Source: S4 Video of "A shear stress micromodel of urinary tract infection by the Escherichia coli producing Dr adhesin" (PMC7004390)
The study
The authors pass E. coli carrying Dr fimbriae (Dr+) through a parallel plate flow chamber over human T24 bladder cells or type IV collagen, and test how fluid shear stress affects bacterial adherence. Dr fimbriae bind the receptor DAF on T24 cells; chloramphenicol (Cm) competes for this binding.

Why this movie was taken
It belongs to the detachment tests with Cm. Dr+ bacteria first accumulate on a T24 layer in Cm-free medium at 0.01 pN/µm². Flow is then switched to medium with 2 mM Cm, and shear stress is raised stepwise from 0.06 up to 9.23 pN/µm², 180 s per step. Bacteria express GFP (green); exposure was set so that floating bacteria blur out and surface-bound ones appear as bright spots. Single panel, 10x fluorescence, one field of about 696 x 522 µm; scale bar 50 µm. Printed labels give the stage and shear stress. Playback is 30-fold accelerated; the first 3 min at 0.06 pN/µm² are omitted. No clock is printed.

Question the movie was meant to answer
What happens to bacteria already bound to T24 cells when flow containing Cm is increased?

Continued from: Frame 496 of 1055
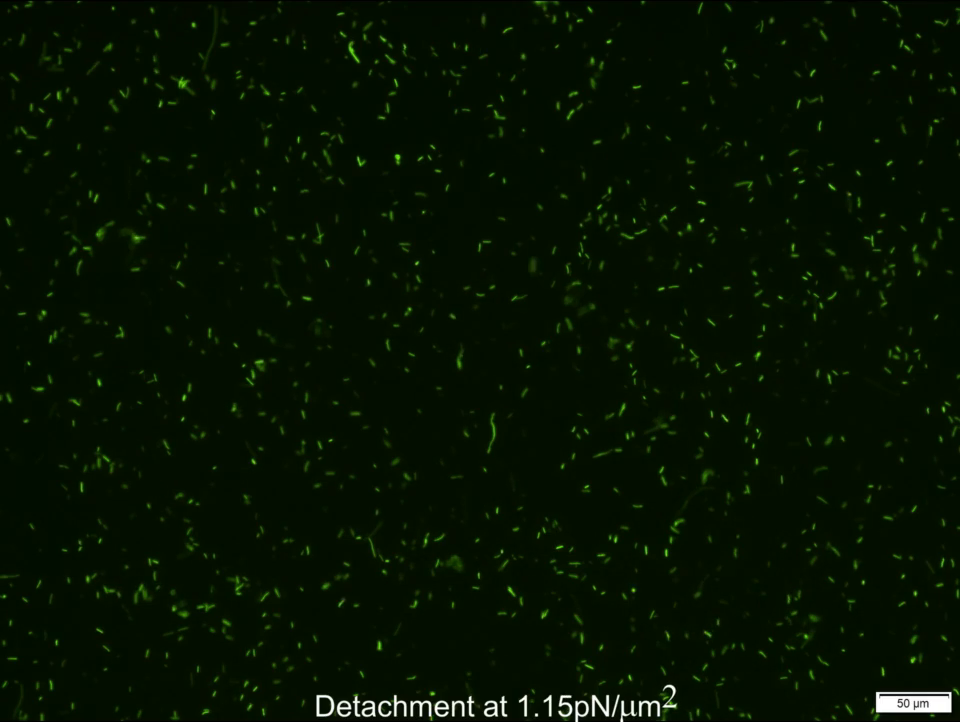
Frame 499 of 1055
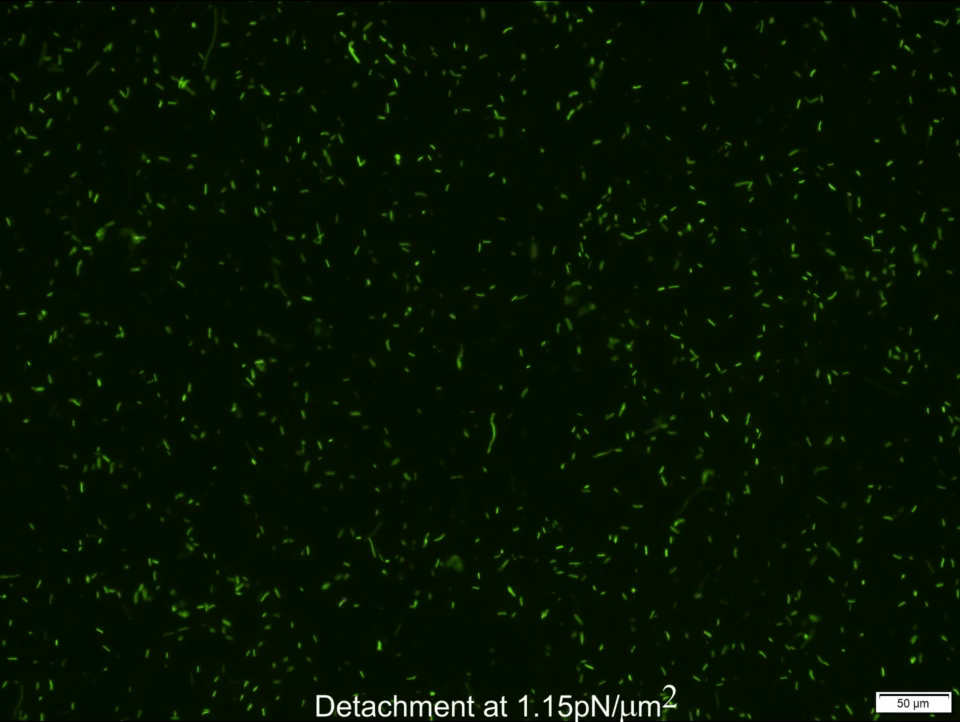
The bound Dr+ bacteria hold through the first few seconds at 1.15 pN/µm². The rods, groups and central filament keep their places and angles on the T24 layer, with no clear departure, creep or swing toward the flow axis. Doubling the load therefore triggers no immediate release. Gradual loss, if chloramphenicol is thinning out Dr–DAF bonds by blocking their replacement, could not show in so short a time.

Only the soft, defocused body above the filament moves, shifting roughly 10 µm along the flow axis and growing fainter. This supports the view that it is a mobile bacterium or small aggregate rather than a new attachment. It travels far more slowly than a freely suspended cell should at this shear, so either flow was still slow around the switch, as I suggested for the previous step, or the body is being held back by brief, weak contacts. Its stationary neighbours show no matching loss, so it does not count as detachment here.

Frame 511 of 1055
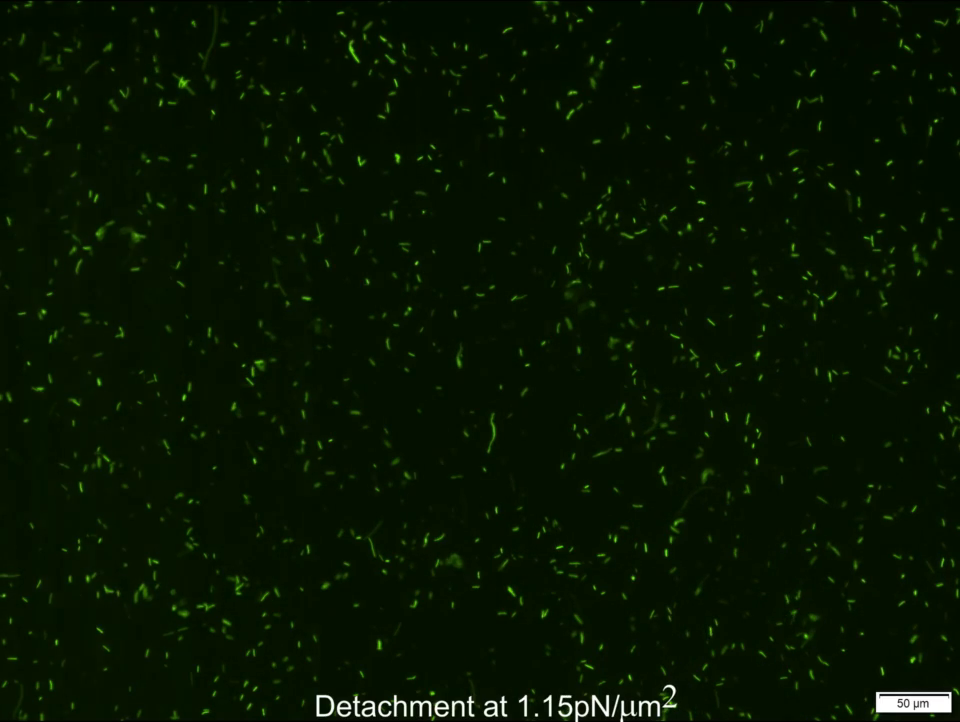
The anchored Dr+ population keeps its hold over roughly the next 15 seconds at 1.15 pN/µm². Nearly all rods, the small groups and the central filament stay in place at their old angles, so no burst of Dr–DAF bond failure follows the step.

A few weakly held cells jump as the full load arrives. To the side of the filament, one of two neighbouring rods moves about 12 µm downstream and settles again, slightly turned; lower down, a compact, bright bacterium moves about 7 µm the same way. Both stay on the layer, so they were probably released from most contacts and caught again, or swung round on a few remaining tethers. Their neighbours do not move, which again points to uneven anchorage.

Mobile material passes over them. A faint, flow-aligned haze sweeps sideways across the field and has nearly left by the end, probably a plume of suspended bacteria smeared into lines as the faster flow clears dead spaces or upstream surfaces. The residents beneath are not visibly depleted, so the plume is not evidence of local detachment. The soft body above the filament has also gone without leaving a bound cell, confirming that it was in transit.

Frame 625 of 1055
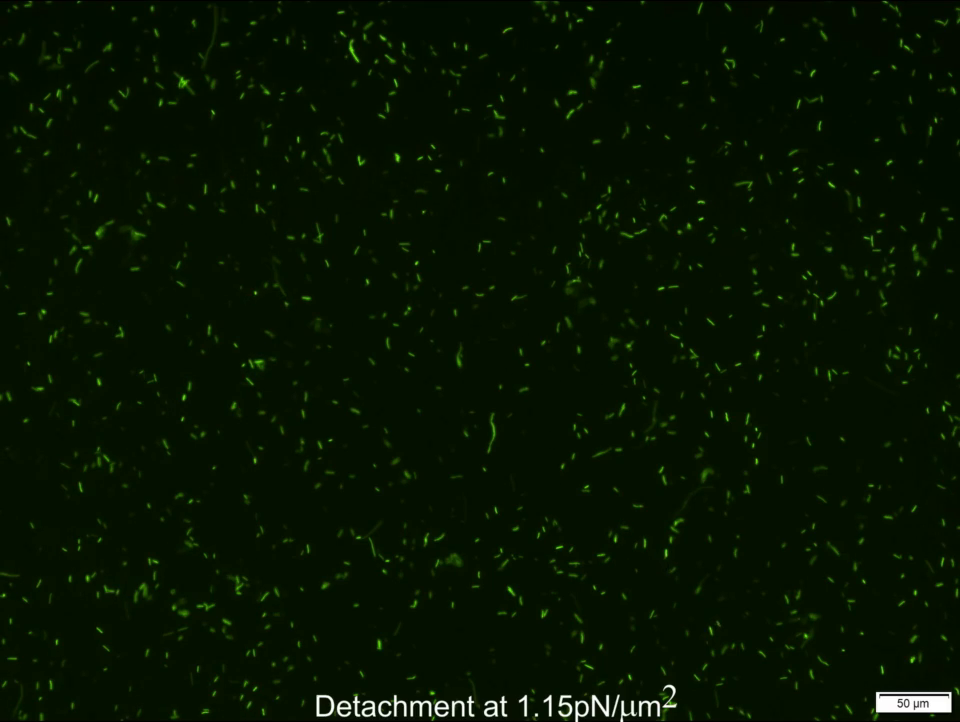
The Dr+ population withstands nearly the whole step at 1.15 pN/µm², more than two minutes since the last note by step timing, without mass release. Nearly all rods, the small groups and the central filament keep their places and angles on the T24 layer, and only about 2% of tracked bacteria are lost over the step. Chloramphenicol has now had about a quarter of an hour to block rebinding, so surviving anchors probably open very rarely, share the load widely or rely partly on non-DAF contacts.

The losses are single and abrupt. The compact cell that jumped at the start creeps a little farther downstream and then disappears, and another compact, bright cell elsewhere leaves without first moving. The flow-aligned haze has cleared with the residents still in place, supporting a passing plume.

One bacterium appears among the rods on one side, first as a short rod lying across the flow, then as a compact bright spot that stays while edging downstream. It is probably a mobile or relocated cell caught by few contacts and tilted end-on, so limited attachment can still occur despite Cm.

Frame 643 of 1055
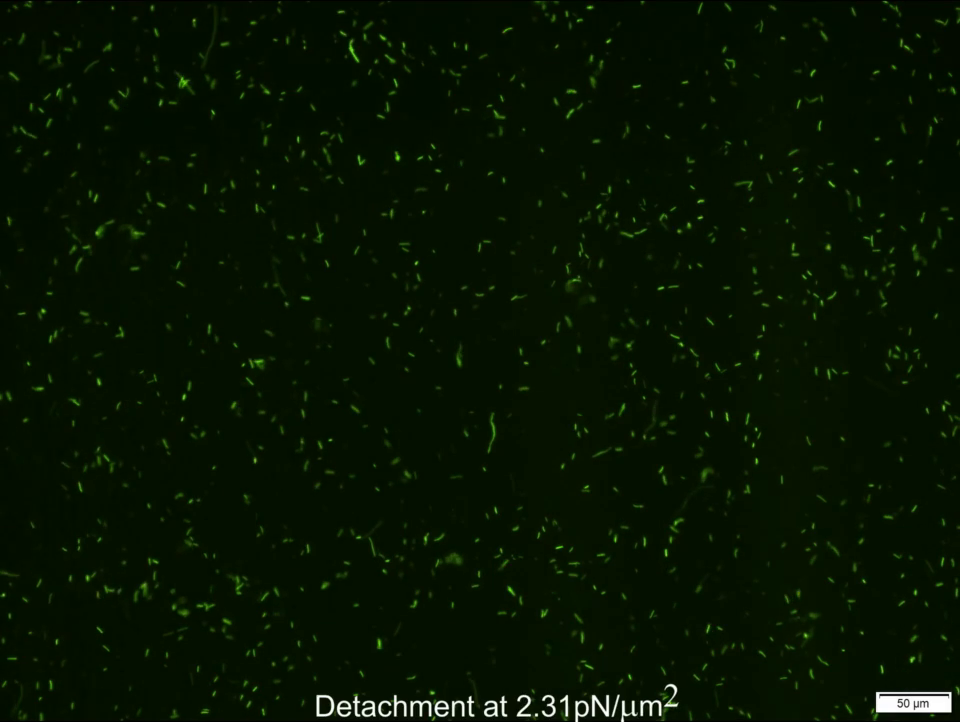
The Dr+ population takes the doubling to 2.31 pN/µm² without a burst of release. Nearly all rods, the small groups and the central filament keep their places and angles on the T24 layer, although drag per cell has probably reached about twenty piconewtons. At the switch the residents slip back upstream and then return downstream within seconds. The slip differs from cell to cell, about 0.15 µm for a typical rod and close to 1 µm for the loosest, so it is not a rigid shift of the field. The bacteria are probably held under tension by stretched tethers or a yielding T24 surface, and relax when flow dips.

Several soft, flow-aligned bodies appear among the residents at the step and are gone within a few seconds, leaving no obvious new bound cells. This repeats the pattern of earlier steps and supports a brief slow-flow period in which drifting bacteria become visible, then are swept away. A faint flow-aligned haze remains toward one side, probably another passing plume.

Detached bacteria from upstream could contribute to this traffic, but local residents are not visibly depleted. Holding for these seconds shows that most anchors tolerate the added load at once; whether chloramphenicol lets them thin out needs the rest of the step.

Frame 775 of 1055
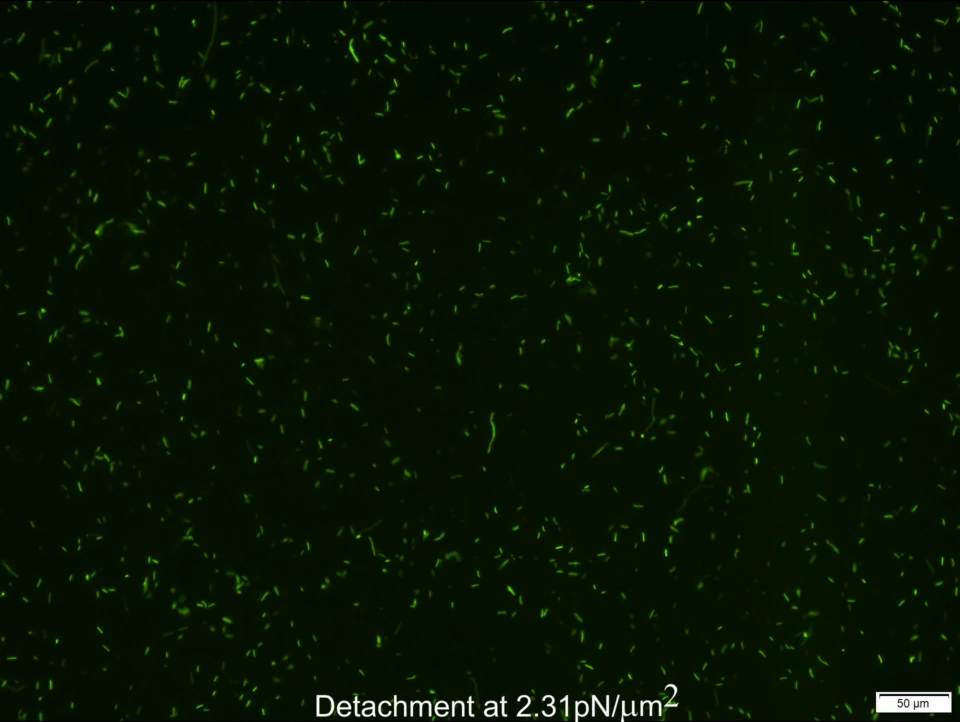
The Dr+ population outlasts nearly the whole step at 2.31 pN/µm², about three minutes by step timing, with most rods and the central filament fixed on the T24 layer. After some 18 minutes in chloramphenicol at progressively higher loads, this is stronger evidence for rarely opening or widely shared anchors. Uptake by host cells, known for Dr+ E. coli in other epithelia, might shelter a few but is unlikely to explain so many sharp surface rods so soon.

Attrition is now visible, with about 4% of tracked bacteria lost over the step. Some losses are staged. A long thin cell lying across a bright clump swings round into the flow, slides out until it reaches well beyond the clump, and is gone by the end, while the clump stays. A rod elsewhere turns across the flow, edges downstream and leaves. The ring-like group on one side loses members, an elongated cell at the opposite edge swings toward the flow axis, and a blurred elongated cell near the filament turns by about 20 degrees. These fit bodies held at only part of their length.

The residents as a whole also edge downstream by about a third of a micrometre, some by over a micrometre, so tethers or the T24 surface are slowly yielding under the load. The flow-aligned haze persists, but does not identify where its bacteria originated.

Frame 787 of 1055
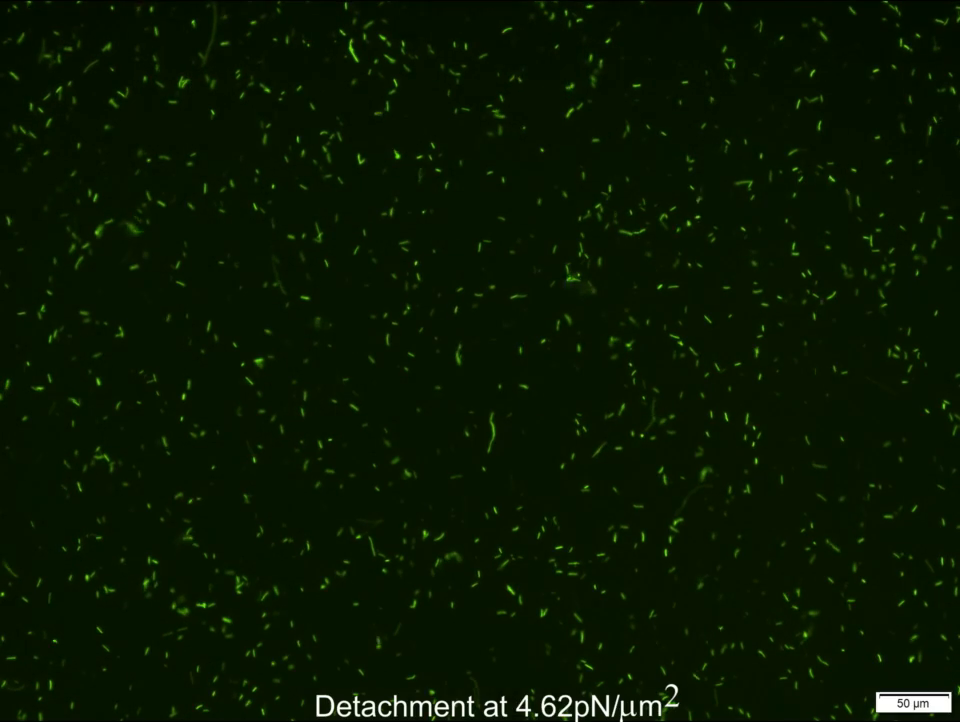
The Dr+ population absorbs the doubling to 4.62 pN/µm² without mass release. Nearly all rods and the central filament keep their places and angles through roughly the first quarter-minute on the T24 layer. By scaling my earlier estimate, drag is now probably around forty piconewtons per cell, so anchorage by only a few load-bearing bonds looks less likely for most residents. Many Dr–DAF bonds sharing the load would fit, although non-DAF contacts remain possible despite the long exposure to chloramphenicol.

At the switch the residents again spring back upstream, typically by about 0.4 µm, and are pushed downstream again as flow builds. This recoil is larger than at the previous step, as expected if the tethers or host surface stretch with load.

The ring-like group near the middle recoils far more: its soft, out-of-focus members slip back about 5 µm and then return. Being blurred, they probably sit above the layer on a rounded, protruding T24 cell that leans downstream in the flow and rights itself when the flow dips.

The flow-aligned haze breaks into faint, defocused patches at the switch, which then vanish, and one brief flow-aligned streak passes later. This fits leftover or upstream bacteria being cleared by faster flow, and none visibly joins the residents.

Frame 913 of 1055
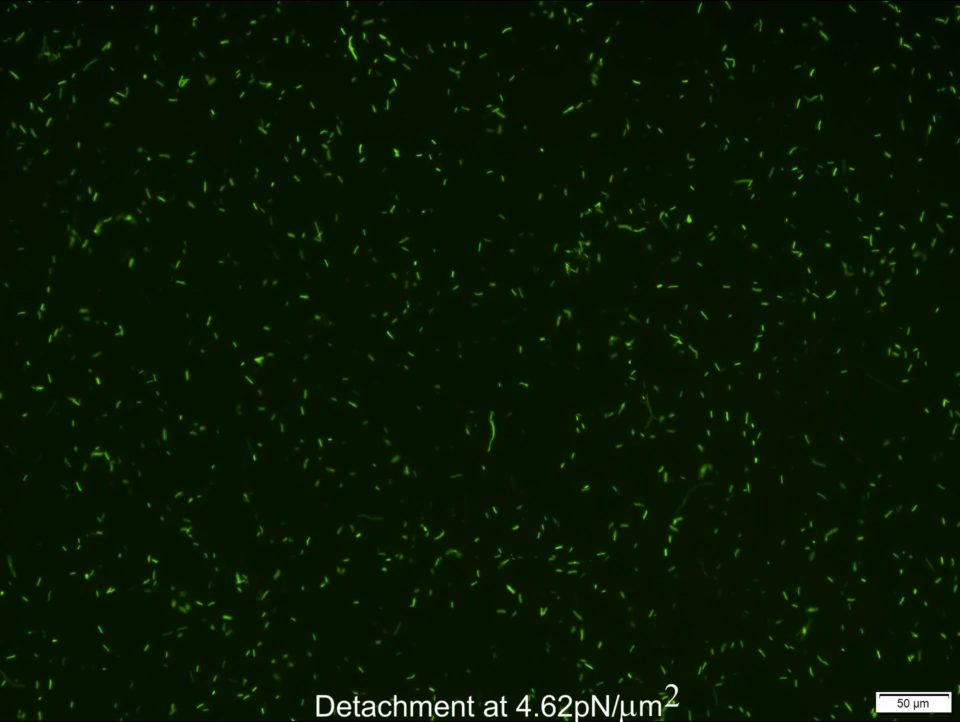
The T24 layer still holds most of its Dr+ bacteria through nearly the whole 4.62 pN/µm² step, but losses are now clearer, about 9% of tracked cells against 1–4% in earlier steps, and several are staged. A short curved rod turns repeatedly while shifting about 13 µm downstream, and is lost in the first minute. An elongated cell beside the central filament pivots into the flow, shifts roughly 20 µm in stages and then disappears, as expected if contacts fail sequentially and a few briefly catch again. Another, above the filament, straightens early, stays put for most of the step, tilts late and is lost. A different rod creeps some 15 µm downstream and then stops, still attached. A long body catches more drag, yet the central filament holds, so bond number and distribution probably matter as much as length. The residents together yield a further 0.6 µm or so downstream.

The ring-like group near the middle moves downstream by about 15 µm. Its blurred members come into focus, outlining a ring about 20 µm across before the outline becomes irregular. This fits a protruding T24 cell tipping over and rolling slowly with its bacteria still attached, so here the weak link is the host cell's own hold. Chloramphenicol may favour the single losses by blocking rebinding, but rising drag alone could cause them.

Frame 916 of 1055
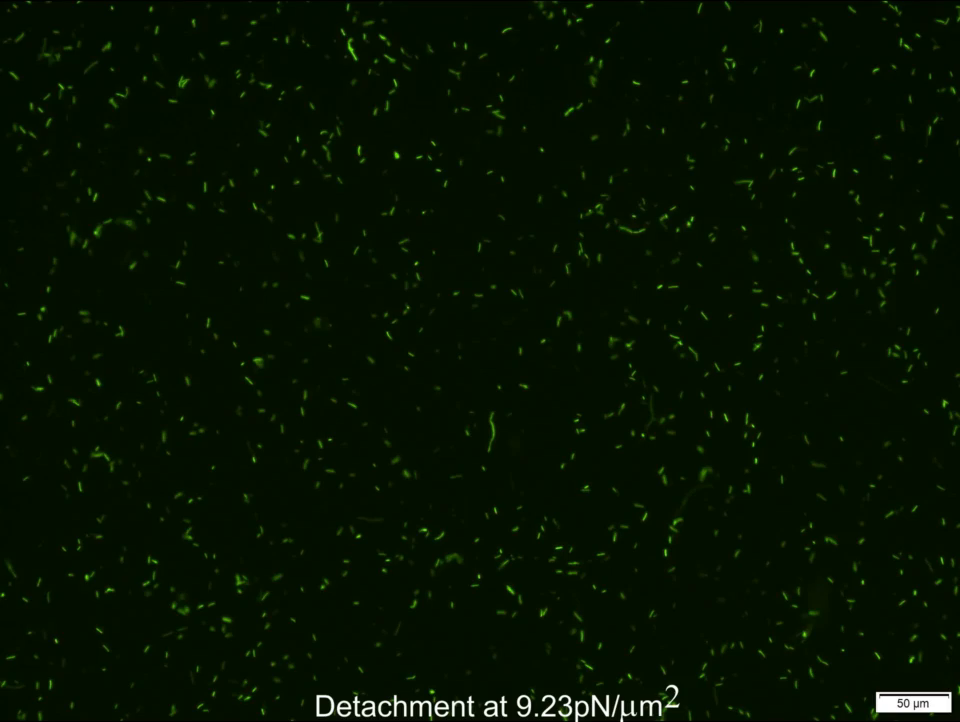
The Dr+ population meets the final doubling to 9.23 pN/µm² still largely in place, but the step disrupts its least stable site at once. The ring-like group, a tangle of rods until the switch, is gone in the first frame at the new shear, leaving a few separated rods that were already beside it. Neighbouring rods keep their places. Such a collective, local departure fits a tipping T24 cell finally breaking loose and carrying its bacteria away, so the failure lies probably in host-cell anchorage rather than in Dr–DAF bonds. Simultaneous release of a loosely linked cluster remains possible.

The other residents recoil upstream, typically by about 0.6 µm and some by 2 µm, the largest recoil so far, as flow dips at the switch. Slack shows in the loosest cells: a compact bright body separates into two elongated parts lying a little upstream, and a thin forked thread straightens. Both are probably flexible tethered bacteria that flow had been bending or pressing together.

The central filament and most rods hold, although drag will probably reach about eighty piconewtons per cell as flow builds. A few soft bodies appear, probably in transit as at earlier steps. Slower losses need more time to show.

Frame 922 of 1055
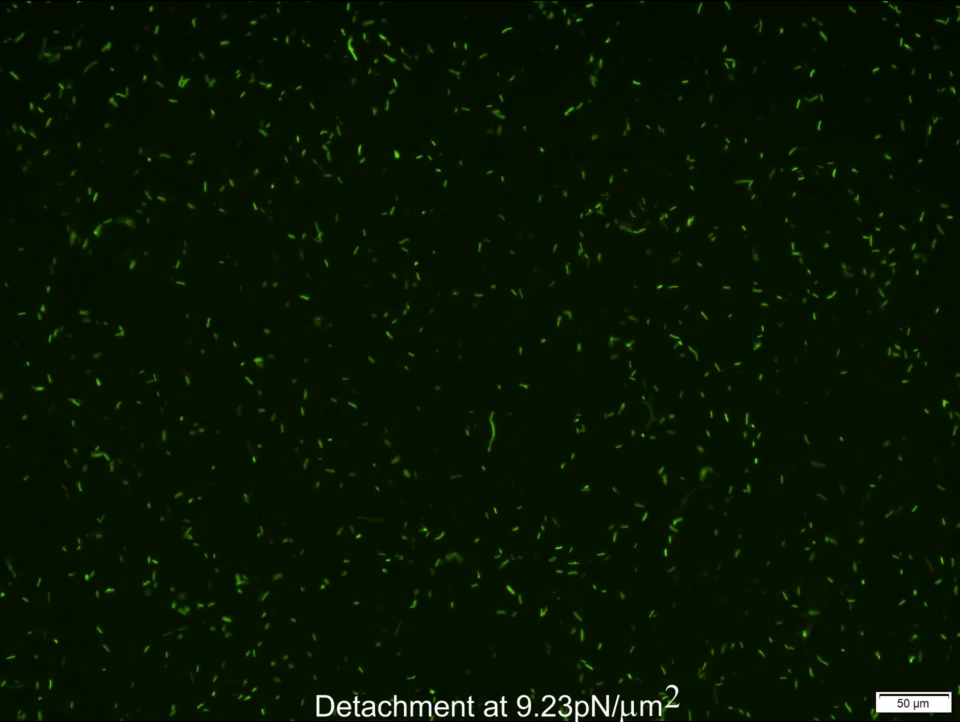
The Dr+ population holds through roughly the first eight seconds of the 9.23 pN/µm² step, with no wave of release after the last doubling. Nearly all rods and the central filament keep their places and angles on the T24 layer, and the residents begin to move back downstream from their recoil as full flow returns. Immediate mechanical rupture of most anchors is therefore unlikely, though this is too short to show gradual loss with chloramphenicol hindering Dr–DAF rebinding.

A curved, elongated bacterium or end-to-end pair in the cluster above and to the side of the filament does respond. It begins as a smooth, sharp arc, then one half becomes blurred and moves as the flow recovers, while the other half stays sharp and in place. The moving half has probably peeled up while the other keeps its contacts, and the sharp boundary between them suggests two cells joined end to end.

The nearby forked thread begins to bow again after straightening, and the compact bright body draws its parts together, as expected if both are flexible bodies pushed by the returning flow. A diffuse body toward the lower edge fades without leaving a clear bound cell, so it was probably in transit.

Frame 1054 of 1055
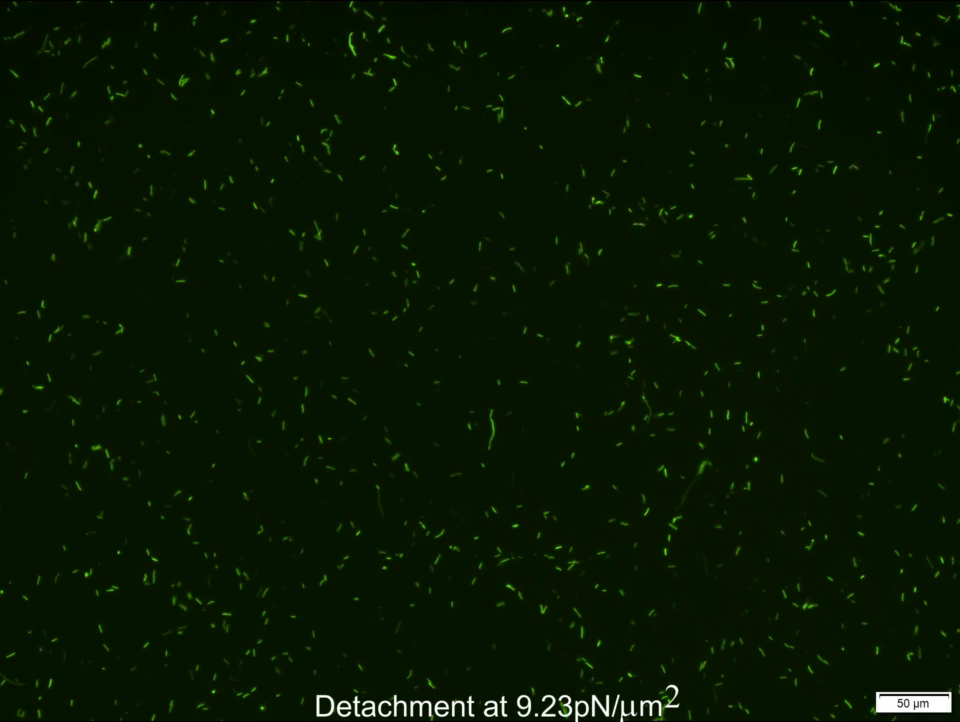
Most Dr+ bacteria remain anchored on the T24 layer to the end of the ramp, though the population is thinner after nearly three more minutes at 9.23 pN/µm². About a tenth of the tracked bacteria are lost in this step, and the field now holds roughly 15–20% fewer bright bacteria than early in the Cm phase. The central filament keeps its place and losses are gradual and mostly single, as expected if cells differ in how many contacts share the drag. The survivors are not quite fixed: they edge a further 0.8 µm downstream, some by more than 2 µm, with no general turn into the flow.

Weak sites fail in stages. The half of the arc that peeled away is caught again about 10 µm downstream and holds for much of the step before it too is largely gone, while its partner stays. One rod leans, edges downstream and leaves; another turns across the flow and later vanishes. A compact clump off to one side stretches with the flow and loosens to a few separate rods, suggesting sequential loss of members, whereas another clump leaves abruptly.

After some 24 minutes in chloramphenicol, blocking free DraE has not caused wholesale release. Slow bond opening, protected rebinding or non-DAF contacts could explain this. Within this movie the losses cannot be assigned to Cm rather than shear.

